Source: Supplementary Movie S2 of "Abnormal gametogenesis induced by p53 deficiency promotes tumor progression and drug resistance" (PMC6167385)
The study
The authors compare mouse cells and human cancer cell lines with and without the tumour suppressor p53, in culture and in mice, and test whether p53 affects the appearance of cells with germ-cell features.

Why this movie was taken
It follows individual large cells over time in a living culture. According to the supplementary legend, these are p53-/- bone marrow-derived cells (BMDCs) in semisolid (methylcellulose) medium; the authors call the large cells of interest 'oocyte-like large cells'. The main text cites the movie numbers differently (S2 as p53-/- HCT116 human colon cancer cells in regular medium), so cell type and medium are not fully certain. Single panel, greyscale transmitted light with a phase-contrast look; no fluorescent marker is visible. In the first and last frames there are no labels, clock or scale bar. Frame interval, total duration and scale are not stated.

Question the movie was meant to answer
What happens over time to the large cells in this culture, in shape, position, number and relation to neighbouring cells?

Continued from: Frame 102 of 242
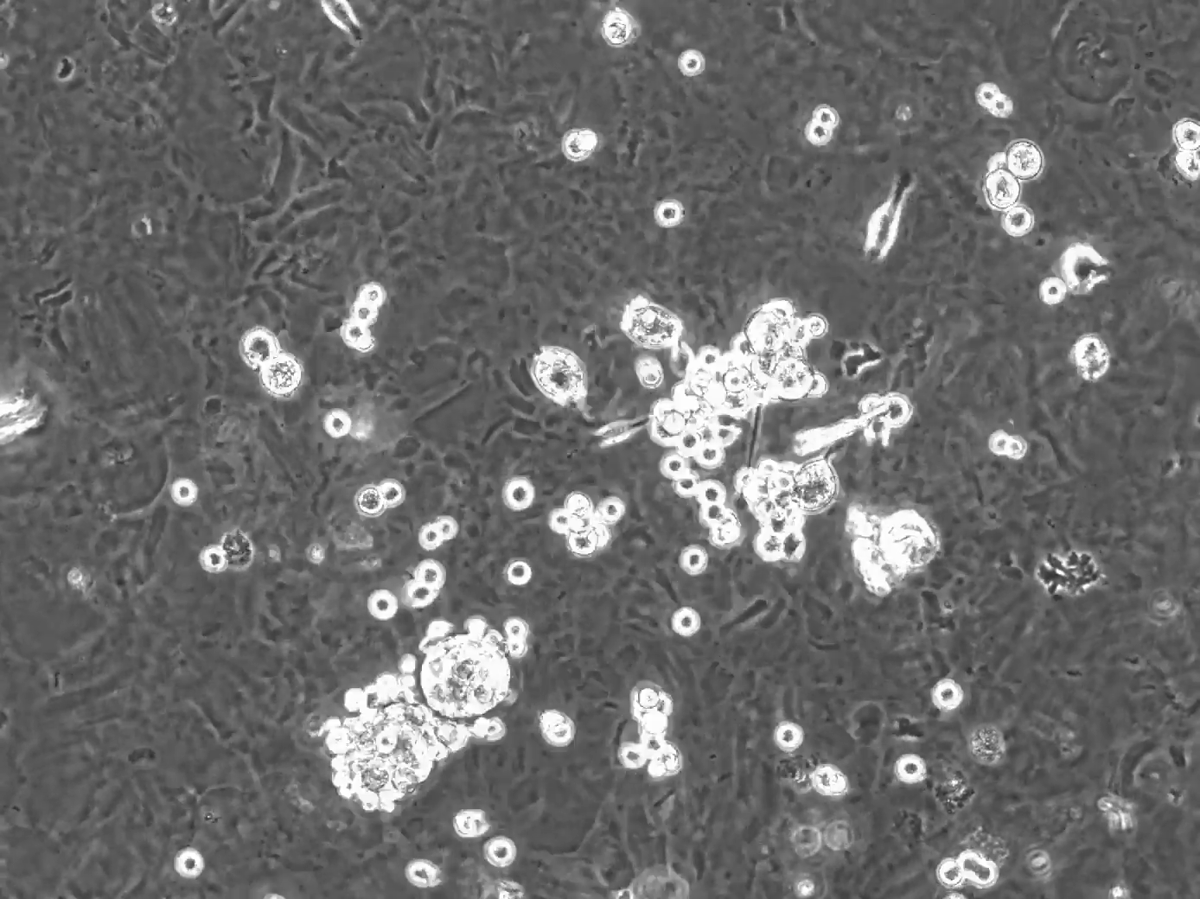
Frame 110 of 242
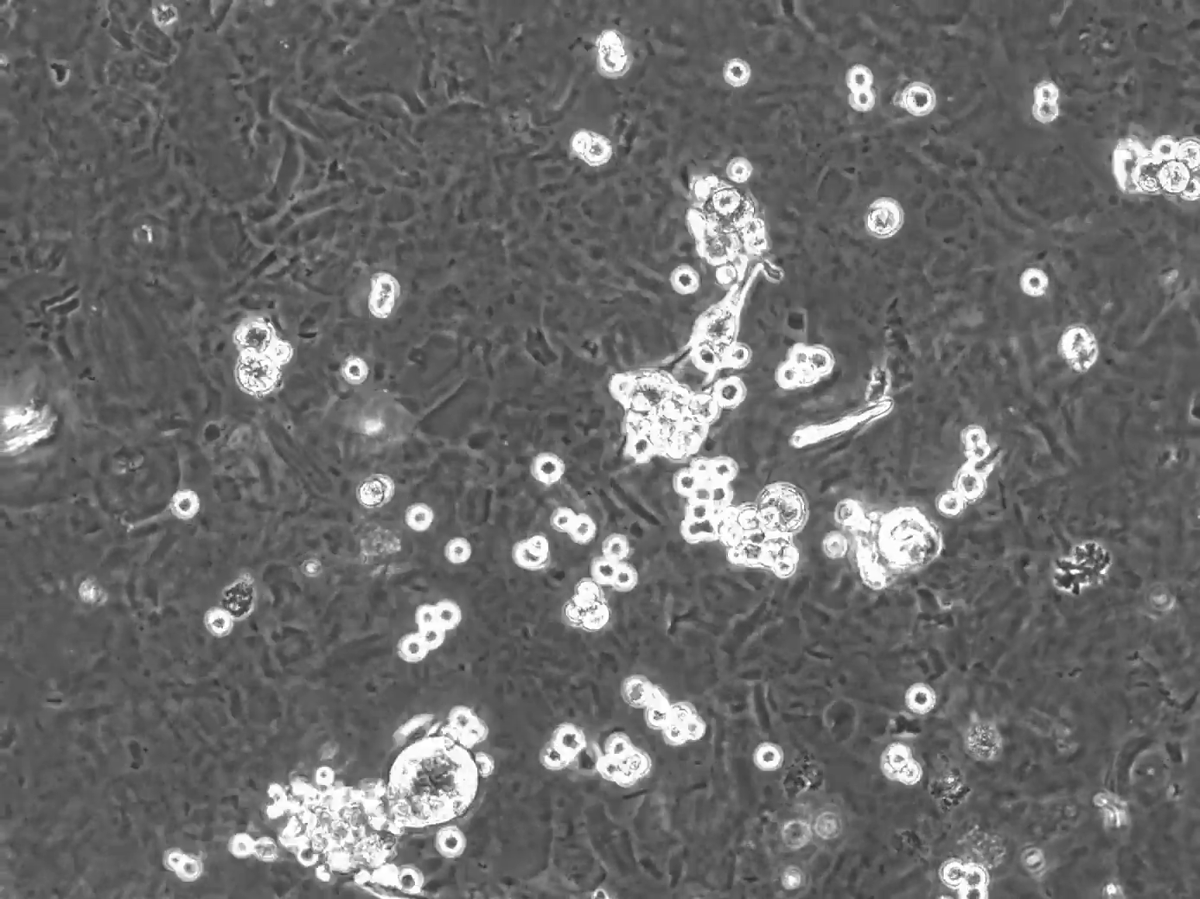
Elongated cells go through a cycle of reaching out, anchoring and pulling in. The tapered cell left of the central cluster extends fine, branched processes that spread on the layer. It later joins the cluster, leaves a process trailing behind and ends compact. That sequence resembles protrusion and contraction in macrophages or stromal cells, but its identity is unproven.

The upper aggregate separates again, so its earlier merger was reversible. It stretches into a star, then sits on a long, straight process whose ends stay nearly fixed, suggesting tension. The aggregate shifts along it toward the upper end; the strand then disappears, leaving a spindle-shaped cell bridging to the central cluster. A few small cells near the large cell also elongate briefly, so spindle shape can be transient.

The large cell drifts away from these groups with its companion, whose outer cells loosen, confirming an aggregate. It sheds much of its own coat but keeps its size and smooth rim. Several rounded, dark-centred compartments appear inside, possibly vacuoles, nuclei or engulfed cells; no division or fusion is visible.

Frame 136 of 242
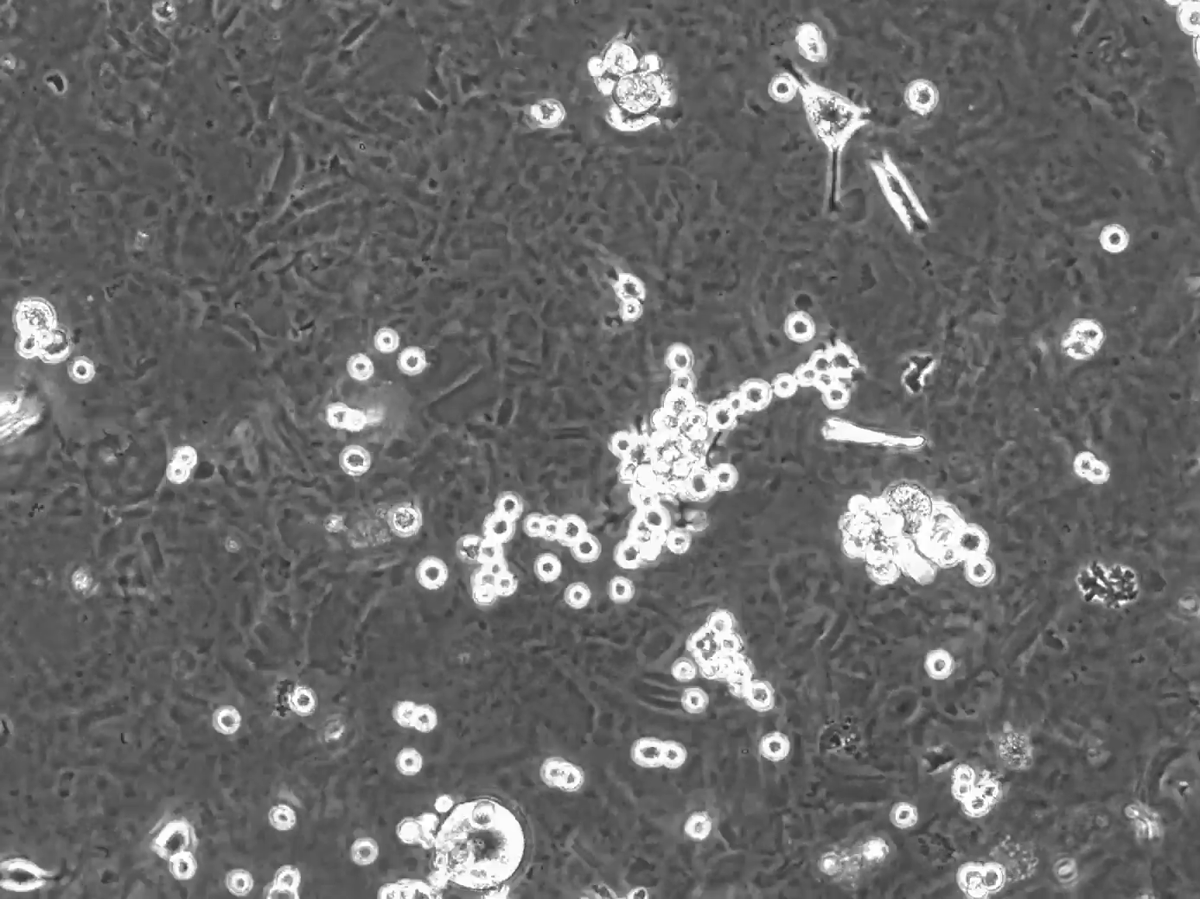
One cell appears to pass from spindle to round to star shape, so these can be states of a single cell type. The spindle bridging to the central cluster lets go of it, then vanishes just as a round, granular cell appears at its far tip, most simply the same cell withdrawn and rounded. That cell stays roughly in place, becomes briefly angular, rounds up, grows a tail and finally spreads three processes, as a macrophage or stromal cell might when it anchors. Beside it, a smaller round cell stretches into a spindle over the same few frames.

The large cell keeps its size and smooth outline but separates from its companion, which is more than two large-cell diameters away when it drops beyond the lower edge. The large cell's interior shifts from mottled to a dark centre, then to rounded bodies set to one side, through rotation, focus or real reorganisation. I see no division or fusion. Another large, round, dark-centred cell, somewhat smaller, shows at the upper corner late on; it may or may not be the one glimpsed early in the movie.

The mobile aggregate packs against the anchored lobed one. The rod swings free at one end while staying straight, so it was only partly anchored.

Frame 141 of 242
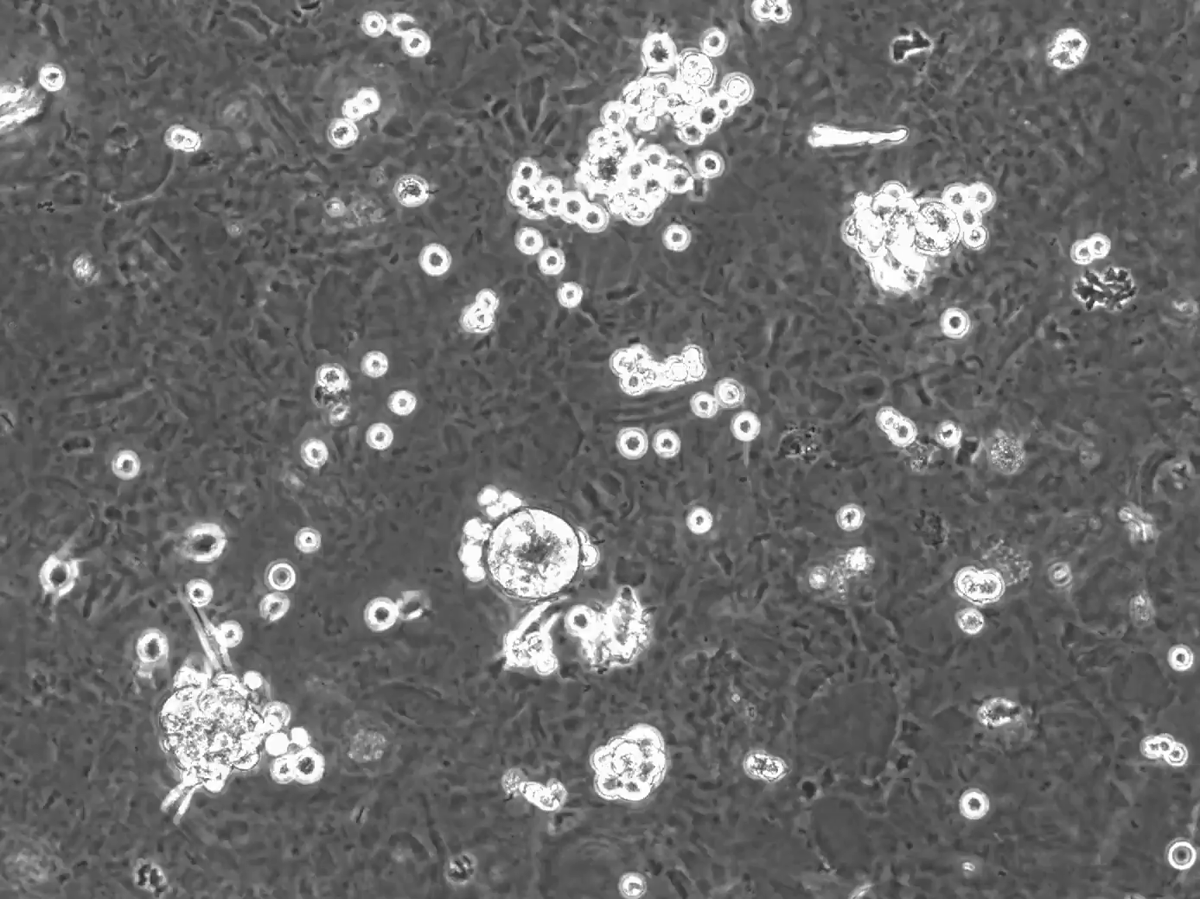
The large cell keeps its integrity while the process-bearing cells around it go on reaching out. The apparent joint leap at the end is the field being recentred, since the adherent layer and anchored bodies shift equally; relative to them, the large cell drifts only about two-thirds of its diameter. Its smooth rim and size persist around a mottled interior with an angular dark centre, and small cells still coat both flanks. I see no division or fusion.

Before leaving view, the star-shaped cell lengthens one process until it meets a round neighbour, which suggests contact-seeking or anchoring. A long strand crosses the nearby aggregate, then disappears as the aggregate rounds up. The chain from the central cluster snaps: most of its cells are gathered in, one small group is left behind, and fine processes at the cluster's edge could be pulling.

The recentring brings new ground into view. The granular aggregate about four large-cell diameters away, now bearing processes, is most likely the former companion, since it lies close to where that body left the field. Two other bodies lie just beneath the large cell, one tapered and one ragged; they were hidden beyond the edge, so they need not come from the companion.

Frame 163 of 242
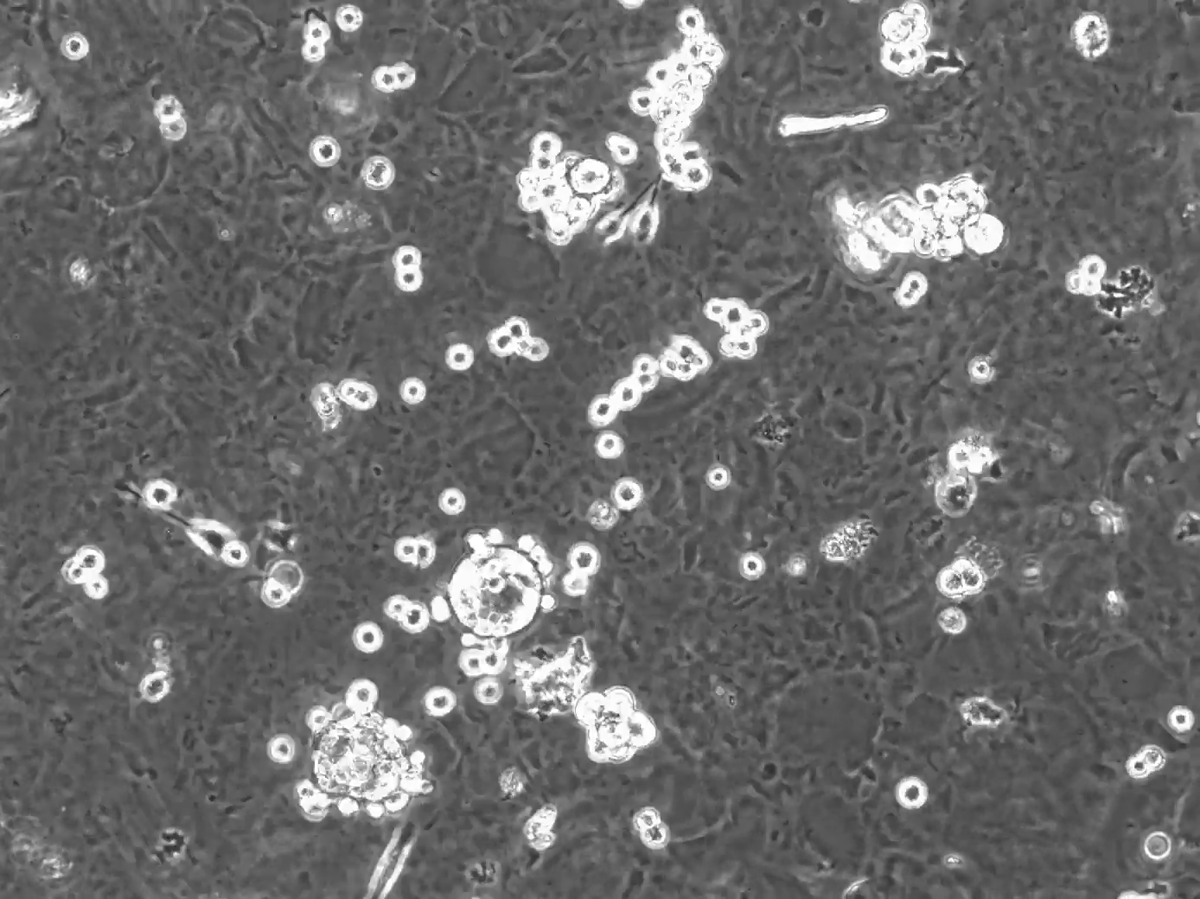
The small cells keep rearranging on the large cell while it stays intact. Their coat shifts from separate patches to a scattered ring of individual cells, so adhesion sites are probably available all around its surface. The rim and size persist. Inside, a central ring-like body gives way to several round compartments, through rotation, focus or remodelling. The thin dark band beneath the coat may be a phase halo, so it is not evidence of a zona pellucida. I see no division or fusion.

The granular companion loses its long processes, then moves nearly two large-cell diameters toward the large cell in two quick steps, without reaching it. The lobed aggregate briefly sends out long, straight processes, one reaching a tapered cell, and then holds a spindle-shaped and star-shaped cell at the end of another; they soon vanish and it ends elongated, consistent with transient anchoring and traction. The central cluster splits, rejoins and splits again, with tapered cells left at the gap.

The tapered body beneath the large cell becomes a spindle and then gives way to a few round cells, while the ragged body beside it keeps its place and outline, as something fixed to the adherent layer would.

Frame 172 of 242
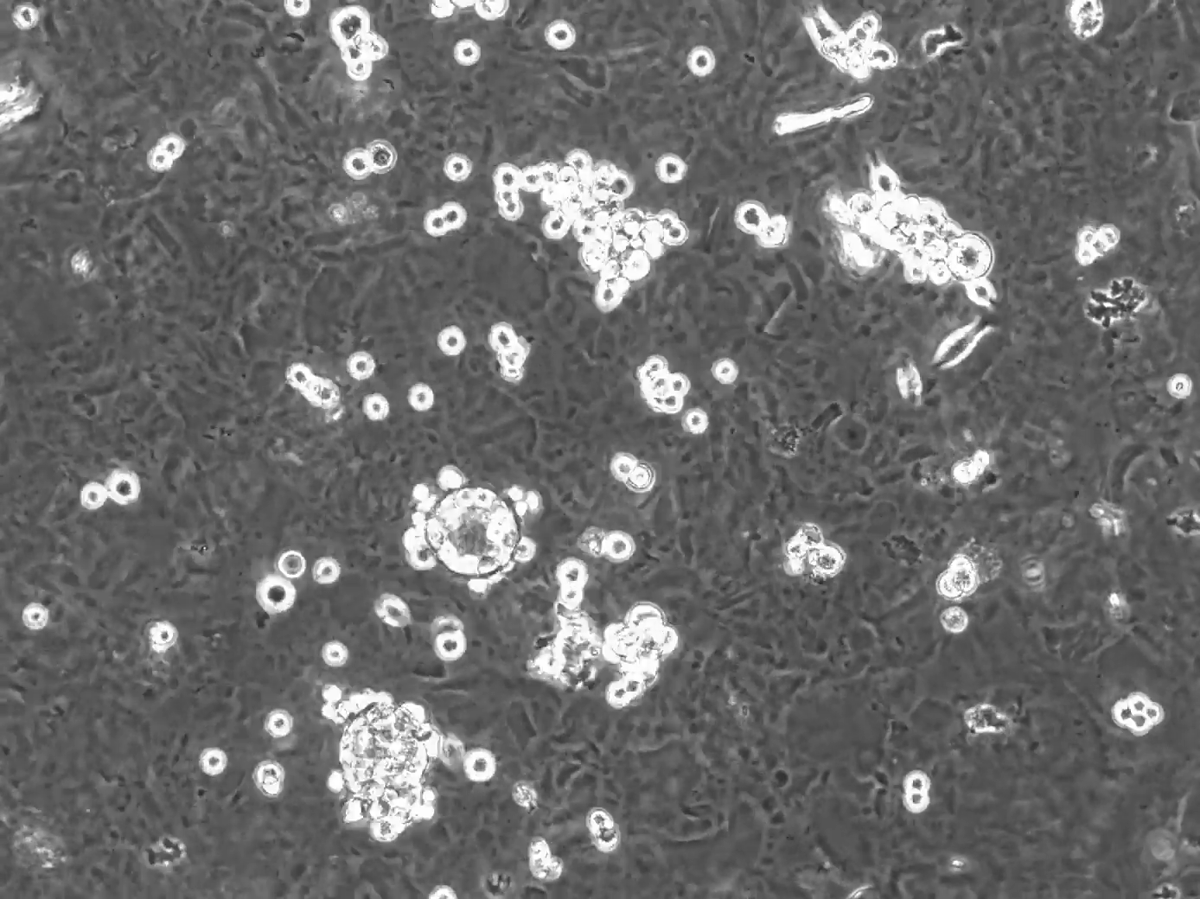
The small cells keep binding and releasing the large cell, which again comes through intact. The ragged granular aggregate and the rosette of round cells beside it close up, press against the large cell's lower flank, and then lie clear of it again, with no lasting merger. The large cell drifts about half its diameter, keeping its size, smooth rim and beaded coat. Inside, several round compartments stand out midway, then give way to a broad dark centre. Dark centres have come and gone before, so rotation or focus explains this at least as well as maturation. I see no division.

The other coated body briefly shows a rounded, mottled core of similar size, so my reading of it as only an aggregate may be wrong; it could hide a second large cell.

The split central cluster rejoins as its tapered cells disappear from view. The anchored aggregate extends and loses long processes, then two spindle cells appear beside it, probably released from it. The short-lived spindle shapes fit contractile, migratory cells.

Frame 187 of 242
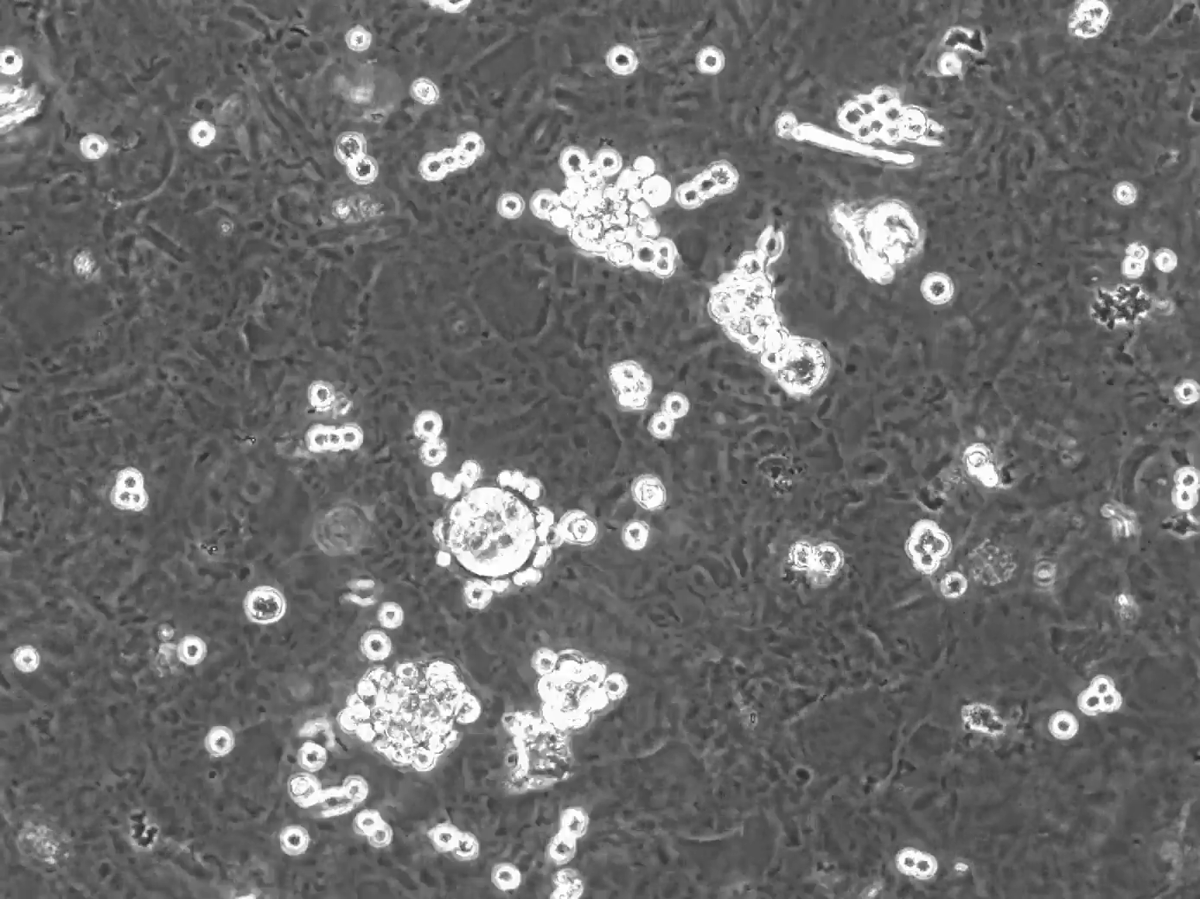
The clustered cells again let go of one another while the large cell stays whole. The anchored lobed aggregate first draws its processes into a compact ball, then broadens and splits: one part stays in place while the other moves off, with a tapered cell at one end and a rounded cell a little over half the large cell's width at the other. Even their close packing was therefore reversible.

Near the rod, process-bearing cells stretch and branch, then gather as round cells alongside it as it swings abruptly about one end. Cell traction could drive this, but flow could too.

The large cell sheds much of its coat midway, baring a smooth rim, and then regains it. Its dark centre moves off-centre and breaks into patches among round compartments, which favours rotation or focus over stable maturation. I see no division or fusion.

The other coated body, the former companion, rounds up but never shows a comparable rim, and ends looking like packed small cells, so a hidden second large cell is less likely.

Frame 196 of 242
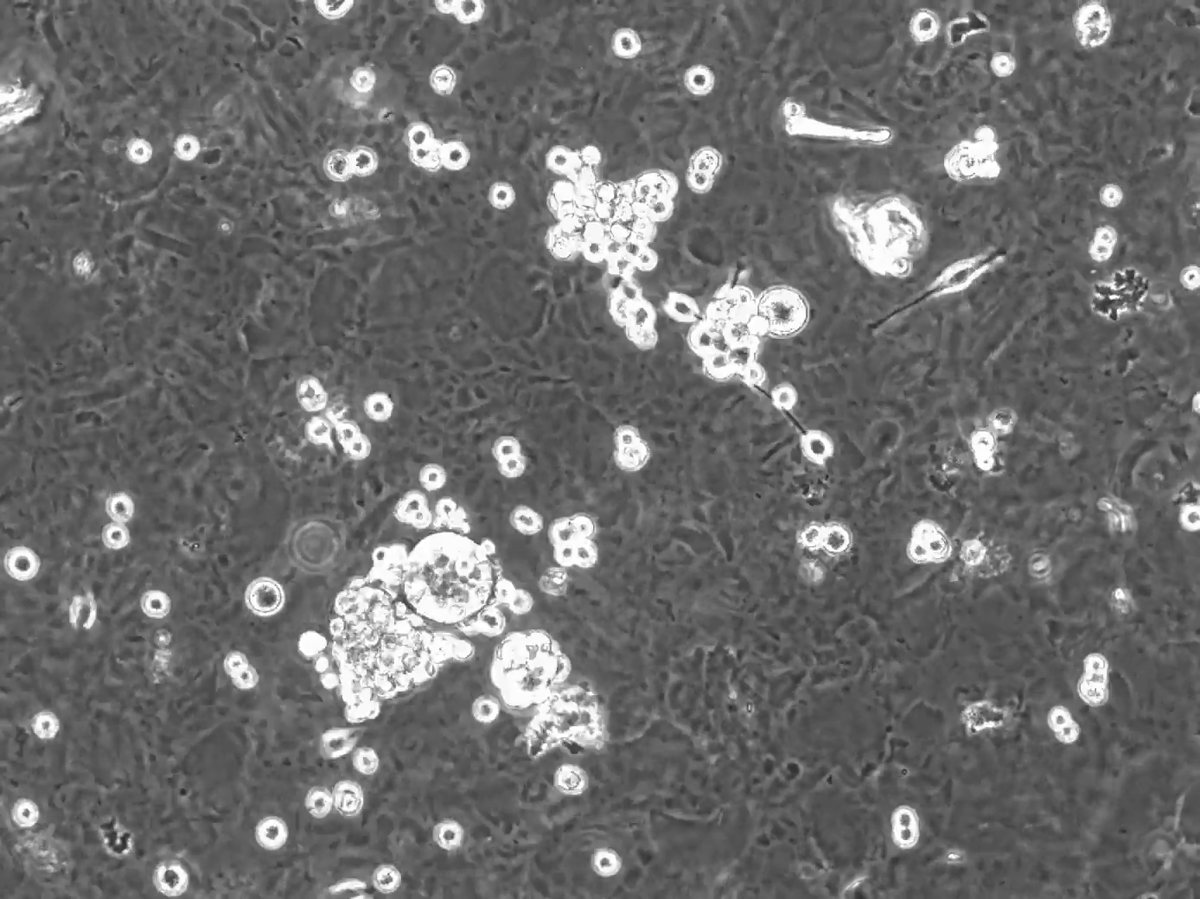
A round cell near the anchored aggregate turns into a spindle almost in place, growing two opposite, tapering processes until it spans more than the large cell's diameter. This repeats the earlier round-to-spindle change and strengthens the case that the two forms can be states of one cell type, probably through rapid cytoskeletal protrusion as in macrophages or stromal cells.

The mobile aggregate meanwhile rounds up, its larger round cell swinging to the other side, and puts out a long, straight process ending at a spindle-bodied cell. A loose small group joins the central cluster and nearly bridges to it, while the round cells beside the rod leave.

The large cell and the granular aggregate approach, separate slightly, then pack together, with small cells crowding the junction; the neighbouring rosette touches the aggregate but separates. Most of the large cell's smooth rim stays traceable, arguing for adhesion rather than fusion. Its angular dark centre again gives way to several round compartments, consistent with vacuoles, nuclei or engulfed cells. I see no division.

